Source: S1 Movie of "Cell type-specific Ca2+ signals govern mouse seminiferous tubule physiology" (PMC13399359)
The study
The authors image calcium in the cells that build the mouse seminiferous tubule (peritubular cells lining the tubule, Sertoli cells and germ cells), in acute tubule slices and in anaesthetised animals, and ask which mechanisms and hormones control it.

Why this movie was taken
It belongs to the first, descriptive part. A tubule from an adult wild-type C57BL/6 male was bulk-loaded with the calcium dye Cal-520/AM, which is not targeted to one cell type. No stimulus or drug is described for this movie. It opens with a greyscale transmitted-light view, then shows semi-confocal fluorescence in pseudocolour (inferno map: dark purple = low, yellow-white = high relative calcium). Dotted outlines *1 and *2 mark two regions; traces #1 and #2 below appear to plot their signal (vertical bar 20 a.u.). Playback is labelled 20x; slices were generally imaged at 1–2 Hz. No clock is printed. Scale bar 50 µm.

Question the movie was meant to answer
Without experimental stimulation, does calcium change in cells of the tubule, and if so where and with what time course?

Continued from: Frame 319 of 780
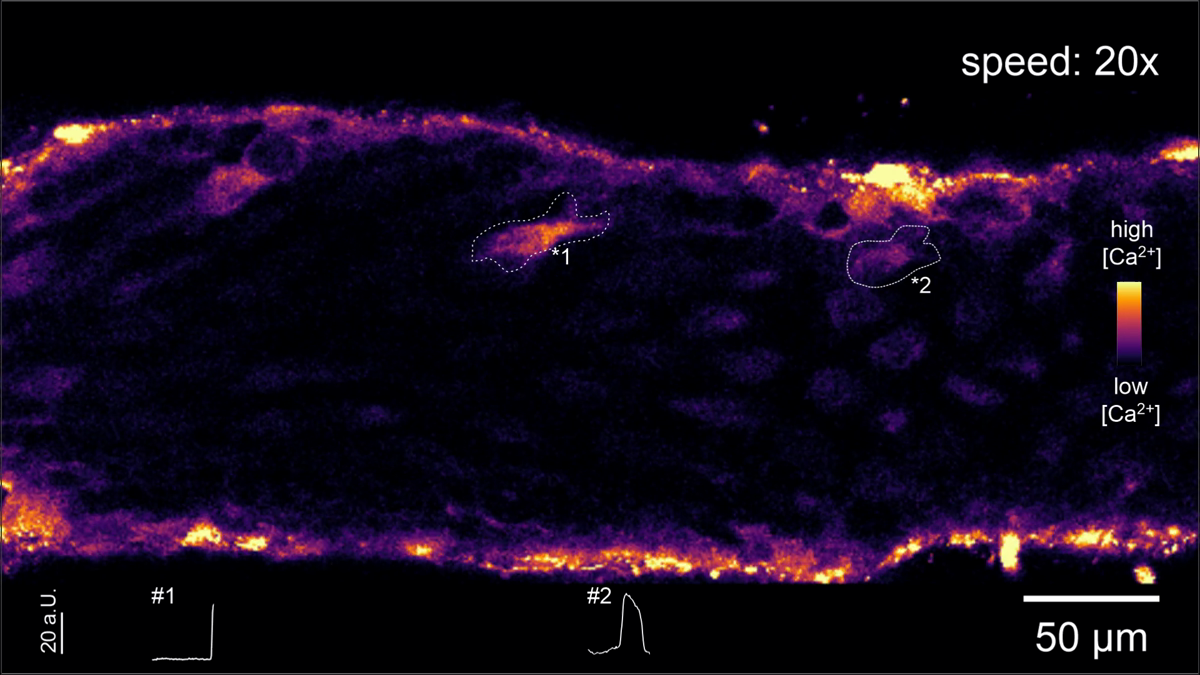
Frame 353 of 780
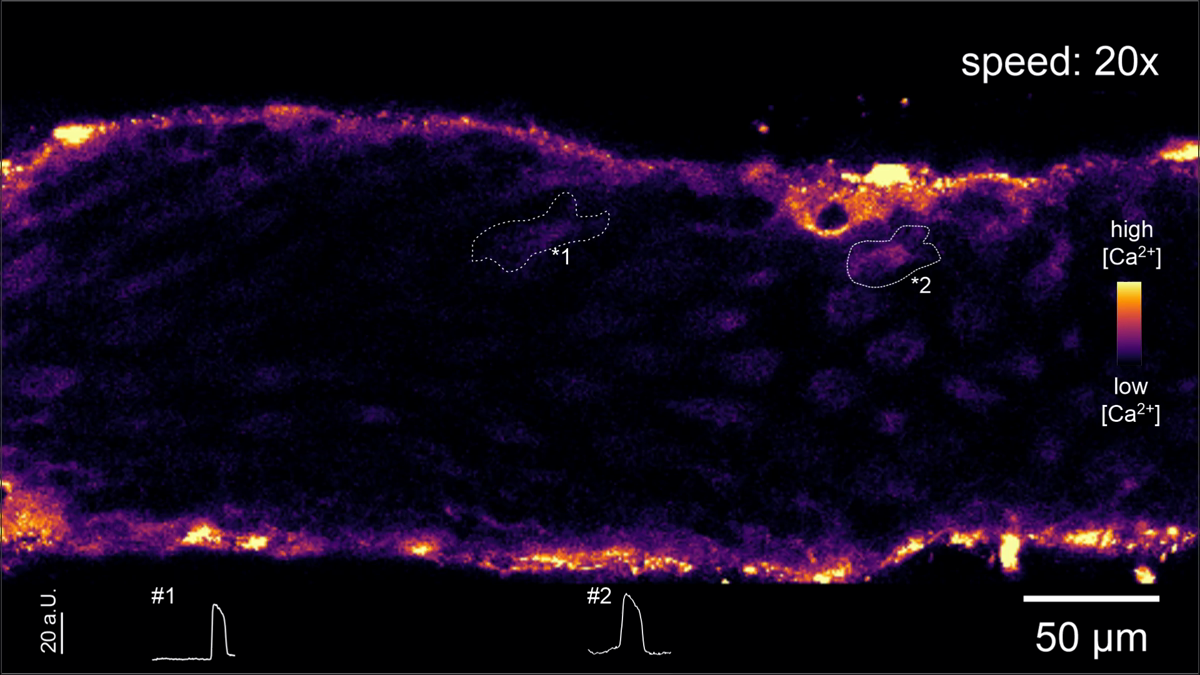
The cell in region *1 has now ended its calcium transient. Its signal sagged slightly on a plateau, then fell steeply to near baseline, lasting about 15–20 s at the assumed playback rate. This repeats region *2's shape in a shorter event, suggesting that release or entry shuts off and pumps then clear the calcium quickly. The wall-side part of the oblique profile also faded, slightly before region *1's main drop, so the quiet state is restored cell by cell.

Calcium then rose within a few seconds in cytoplasm beside the wall clump next to *2, outlining the dark round profile whose centre stayed dark. That fits Sertoli cytoplasm around a poorly loaded germ cell, although a vacuole remains possible. Region *2 stayed near baseline in its trace, so this activity did not retrigger it.

On the opposite wall, a short stretch flared and subsided within roughly 10 s, possibly a peritubular cell with briefer signals. The wall did not visibly contract.

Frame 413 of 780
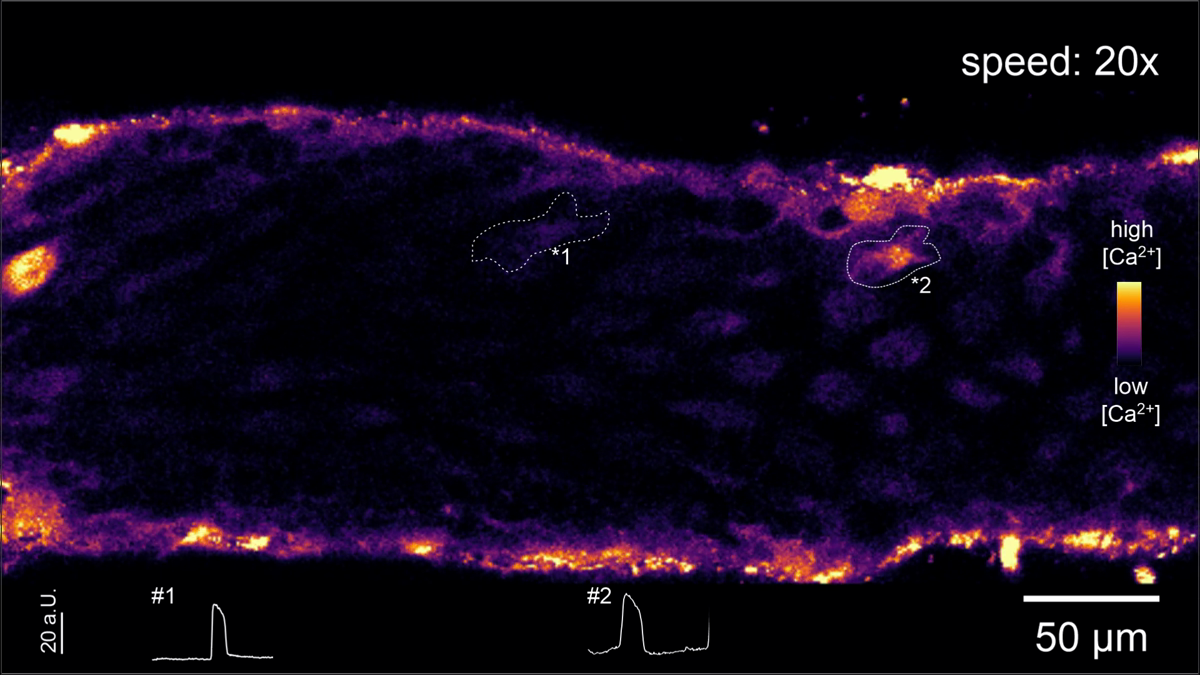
A previously quiet inner cell and the cell in region *2 now raise their calcium, so single cells can fire repeatedly. Region *2 stayed near baseline, crept up slightly, then jumped by about 12 a.u. at the very end, roughly 90–110 s after its first onset at the assumed playback rate. The rise so far sits mainly in its compact core. The cell at the opposite wall has also fired again, about 95–115 s after its earlier pair began. Recovery between events probably reflects refilled stores or channels ready to reopen.

The inner cell, about 40 µm beneath the upper wall, went from dim to near saturation within about 3 s and remains bright. Its smooth, oval outline, about 25–30 µm long where visible, suggests a large germ cell, but the edge of the view cuts it off and could hide a process. Its neighbours did not follow, which argues against rapid spread.

The cytoplasm around the dark round profile peaked and faded over about 20–25 s. Soon after it lit, a compact patch on its side facing *2 saturated, and it recovered slightly later. Region *2 fired about 20 s after this activity subsided, so I was premature in excluding any influence on it, though coincidence remains likely. Region *1 stayed quiet, and the wall did not visibly contract.

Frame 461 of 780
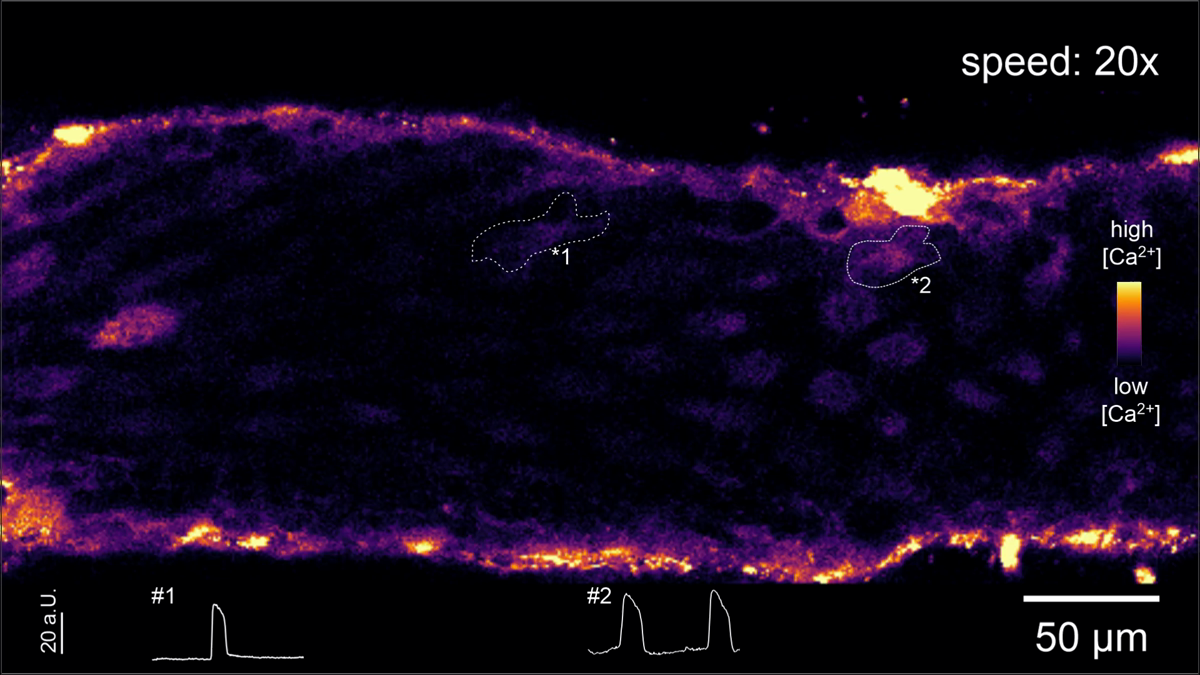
The cell in region *2 completes a second calcium transient much like its first: a steep climb to about 28 a.u., a sagging plateau, then a fast drop to near baseline, all in roughly 30 s at the assumed playback rate. Such repeatable size and shape suggest a regenerative release or entry that shuts off before pumps restore rest. The opposite-wall cell repeats itself too, adding a second flare 16–19 s after its latest one, just as in its first pair, so its doublets look like a property of the cell. The oval inner cell also recovered, mostly within 5–6 s, so its rise was signalling rather than damage.

Deeper in the tubule, a dark cell then fired. Calcium appeared first at one tapered end and filled the roughly 30–35 µm body within about 6 s, as expected if release at one site recruits the rest. It lies about 45 µm from the oval cell, and cells between stayed dim. Its type is unclear.

The patch between the wall clump and *2 saturated again, but 30–36 s after *2's onset and once *2 had already fallen, against 10–12 s and during *2's plateau the first time. So variable a delay makes direct coupling less likely, though not excluded. Region *1 stayed quiet, and the wall did not visibly contract.

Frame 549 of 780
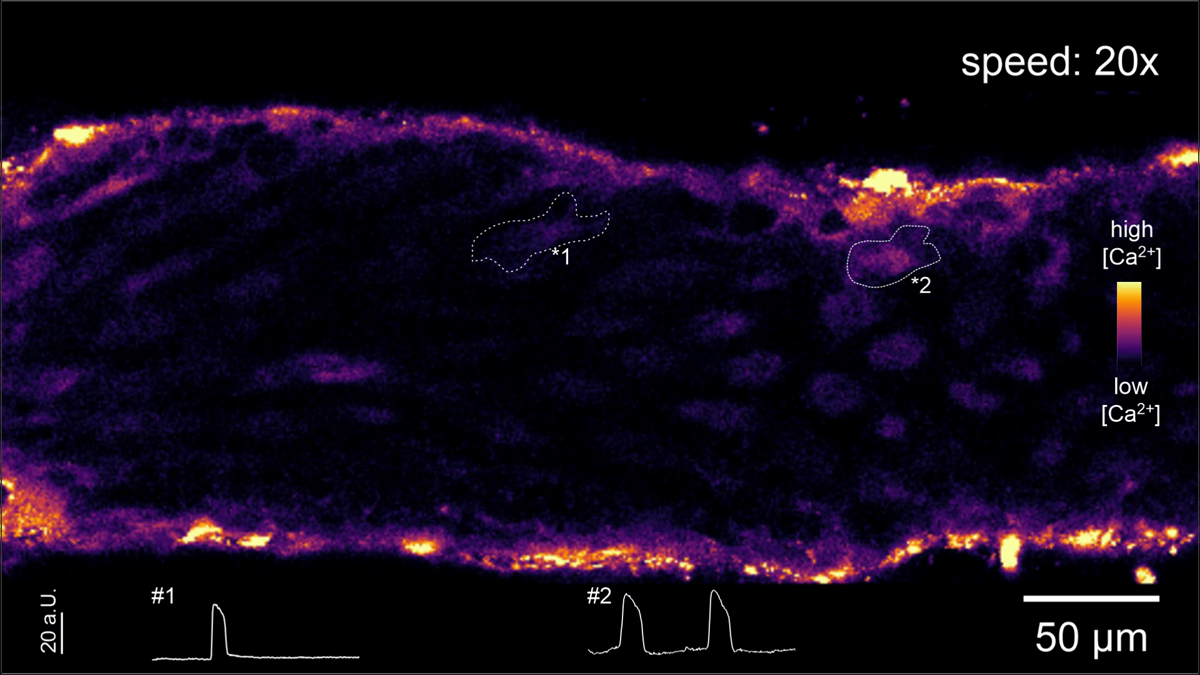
Cells deep in the tubule now take turns raising their calcium, while both outlined cells stay at rest. The tapering cell falls to near background within about 10–12 s at the assumed playback rate. Two slender cells nearer the opposite wall then brighten, followed 2–4 s later by a neighbour about 20 µm from one of them, and these two neighbours then fall almost together. A separate cell then fires and recovers, holding its signal for at least 10 s. At the end, another deep cell and an oblique profile just beneath the upper wall brighten.

The neighbours that rose and fell nearly in step could be coupled; germ cells are known to stay joined by intercellular bridges (PMC3045441). But the later jumps follow no steady direction and skip dim cells, which favours mostly independent triggering. These elongated bodies, roughly 20–40 µm long, could be germ cells or Sertoli processes.

The patch beside *2 shrinks slowly after its flare, and region *2 does not refire, so its two transients do not establish a regular rhythm. The wall did not visibly contract.

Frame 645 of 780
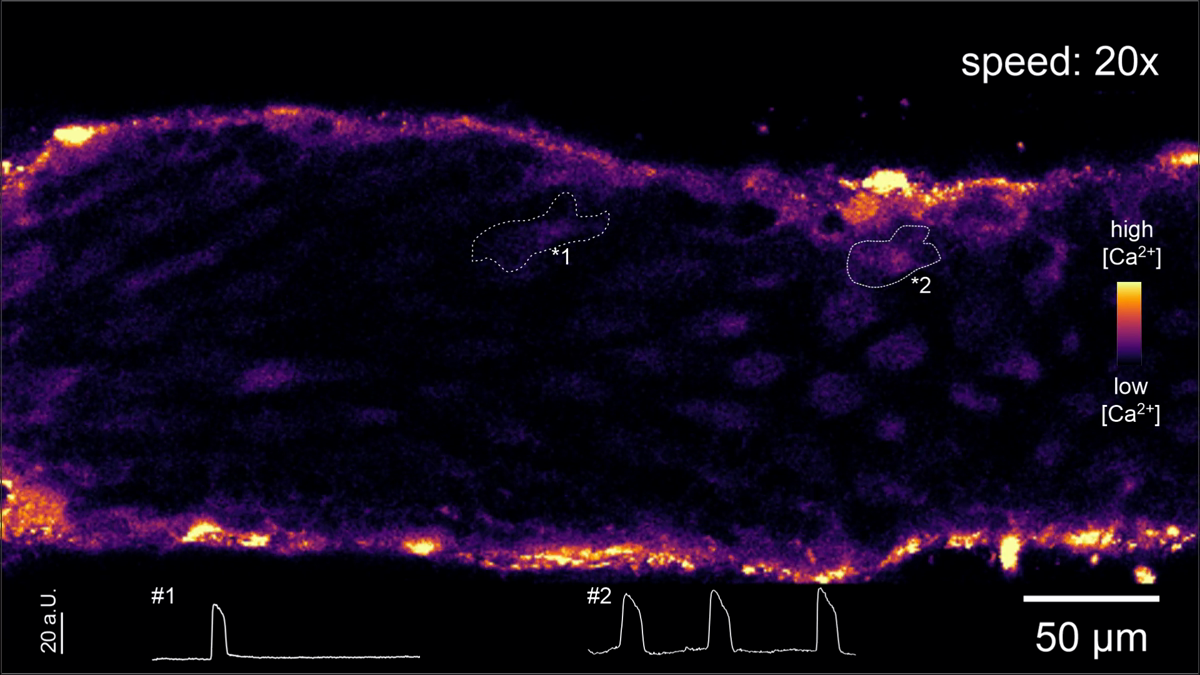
The cell in region *2 fires a third stereotyped transient: calcium climbs steeply by about 29 a.u., sags, then drops to near baseline, all in about 25–30 s at the assumed playback rate. It began roughly 115–138 s after the second onset, against 90–110 s for the first gap, so its timing is loose. The opposite-wall cell keeps better time: it fires a third pair, with flares 15–18 s apart, about 100–120 s after its second pair began against 95–115 s before. An internal cycle of store release and refilling could pace it, but this is a guess. Region *1 has stayed silent since its single event. This time the patch beside *2 did not flare in the 15–20 s after *2 fell, which further weakens the coupling I suggested.

Elsewhere, a slender profile about 60–65 µm long brightened most at its middle, then faded. That length suits a Sertoli cell reaching toward the lumen, though aligned germ cells remain possible. The upper-wall patch that fired at the start of the recording, perhaps peritubular, fired again, this time for only about 8–10 s, while a deep oval cell about 100 µm away was also raised. The deep cell rose first and fell later, and dim cells lay between, so coincidence is likely. The wall did not visibly contract.

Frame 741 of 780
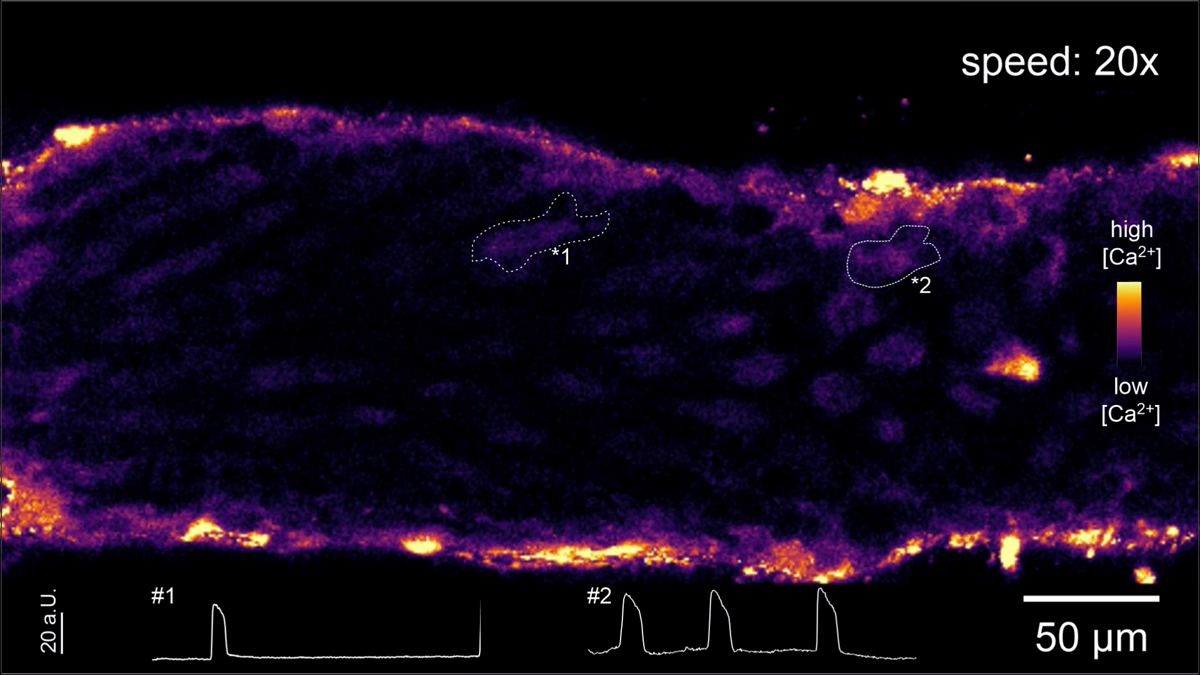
The cell in region *1 now appears to be starting a second calcium transient, nearly five minutes or more after its first at the assumed playback rate. Its trace jumps by about 25 a.u. after a long flat stretch, while its tapering body has only modestly brightened, so the trace may run slightly ahead of the image. Region *2 stays at rest.

Other cells repeat themselves. The oval inner cell fires again with almost the same height and duration as before (about 17–21 s), some 3 min after its first event, so stereotyped transients are not limited to the outlined cells. The deep oval cell refires within about 10 s of recovering, so at least this cell needs no long rest. They overlap about 100 µm apart with dim cells between, probably by coincidence. The opposite-wall cell starts a fourth pair, about 105–125 s after its third began, and its second flare is still raised.

The inner end of the upper wall's slender profile nearest that wall also lit without the rest, so the profile may be two cells or a Sertoli cell with separate compartments.

A tapering inner cell on the *2 side rose and has stayed high for about 50–60 s, creeping upward, far longer than region *2's events. Prolonged entry or slow clearance could explain this, though damage is possible until it recovers. The wall did not visibly contract.

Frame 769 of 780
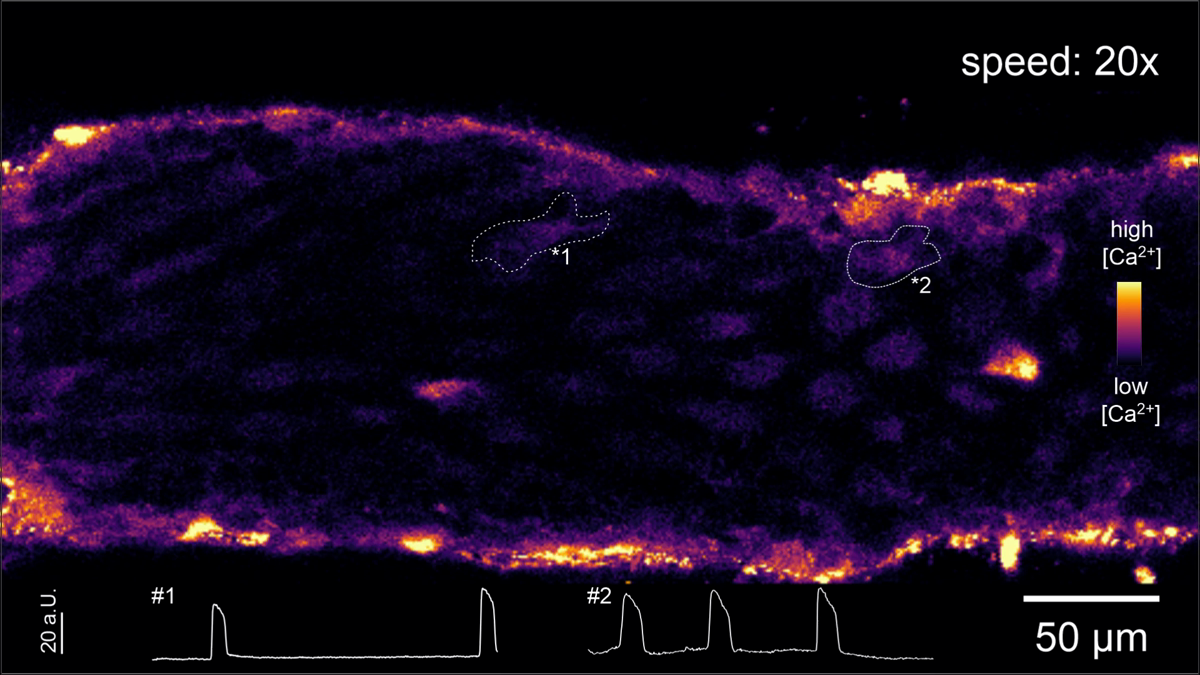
The cell in region *1 completes the second transient that had just begun. Calcium fills its tapering body within a few seconds, sags while staying highest toward the narrow end, then falls steeply to near rest, about 15–20 s in all at the assumed playback rate. The duration matches its first event, which suggests the same shut-off and pump-driven clearance. However, the peak is about a quarter higher (roughly 32 against 26 a.u.), so this cell's response is not strictly all-or-none. A longer refill of stores during the roughly five-minute wait could explain the larger rise, but this is a guess.

As *1 recovers, a slender cell about 20 µm long, deep in the epithelium and roughly 65–70 µm away, jumps from dim within several seconds. Cells between them stay dim, again favouring independent triggering. The tapering cell on the *2 side remains raised after more than a minute, so impaired clearance or damage is still possible. Region *2 stays quiet.

The walls show no twitch here, but since live recording began they have crept toward each other by about 5 µm in all, some 3% of the width. Slowly building peritubular tone could do this; settling tissue or a slow change of focal plane could too.

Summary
The seminiferous tubule holds germ cells among Sertoli cells, inside a wall of contractile peritubular cells. With no stimulus described, individual cells here repeatedly raised and cleared calcium, mostly at separate sites and times. Frames 1–219 show only a held reference view, fades and a static fluorescence image. Active recording spans roughly frames 221–769, about 6–7 min of tissue time if playback is 25–30 frames per second; all times below assume that.

Cell *2 fired three times, with gaps of about 90–110 and 115–138 s, each event lasting about 25–32 s. Cell *1 fired twice, nearly 5 to almost 6 min apart, for 15–20 s each. Both rose steeply, sagged on a plateau, then fell quickly, probably through release or entry that shuts off and lets pumps restore rest. A cell at the opposite wall, with a compact body and an inward arm, was the most regular: four pairs of transients, flares 15–21 s apart within a pair and pairs starting 95–125 s apart. An oval inner cell, a deep cell and an upper-wall patch also fired twice. One tapering inner cell stayed high for over a minute, to frame 769. I saw no wave across the tubule, although calcium filled one deep cell from its end. The wall made no fast contraction, but the tubule narrowed steadily by about 5 µm (3%).

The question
Yes: calcium changes without experimental stimulation. The movie answers this clearly for occurrence and time course, but only partly for cell type. Transients arose in the wall (frames 221–265, and the paired cell from 261 onward), in *2 (319, 461, 645), in *1 (319–353, 741–769) and in cells deep in the epithelium (413–769). Most rose within seconds and lasted from about 10 s to half a minute. Drawn-out shapes suggest Sertoli cytoplasm, ovals suggest germ cells and thin wall signals suggest peritubular cells, but Cal-520 cannot confirm these identities. Uneven loading and saturated clumps hide some activity, and slicing or illumination could have provoked some of it. One tubule cannot show how general this is.

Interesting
1. Each repeating cell had its own pattern: *2 kept its duration with loose gaps, *1 waited about five minutes and returned about a quarter higher (32 against 26 a.u.), and the opposite-wall cell fired evenly spaced pairs. Some cells may carry an internal calcium cycle while others are triggered by chance. Fairly sure of the pattern, unsure of the cause. Test with longer recordings, store depletion (thapsigargin) and calcium-free bath.

2. Calcium rose in cytoplasm around dark round profiles (frames 265, 353). Sertoli cells may signal around the germ cells they enclose. Low to moderate confidence, since vacuoles remain possible. Test with a Sertoli-specific calcium indicator plus nuclear and membrane dyes.

3. Wall patches raised calcium without a matching twitch, although in living mice peritubular calcium signals accompany contractions (PMC7840184). These signals may be too local or weak, or belong to other wall cells. The slow narrowing was not timed to any transient; it could be rising tone, settling tissue or focal drift. Confident that no large fast contraction occurred, unsure about the rest. Test with a peritubular-specific indicator, wall tracking with focus control and a contractile agonist as a positive control.

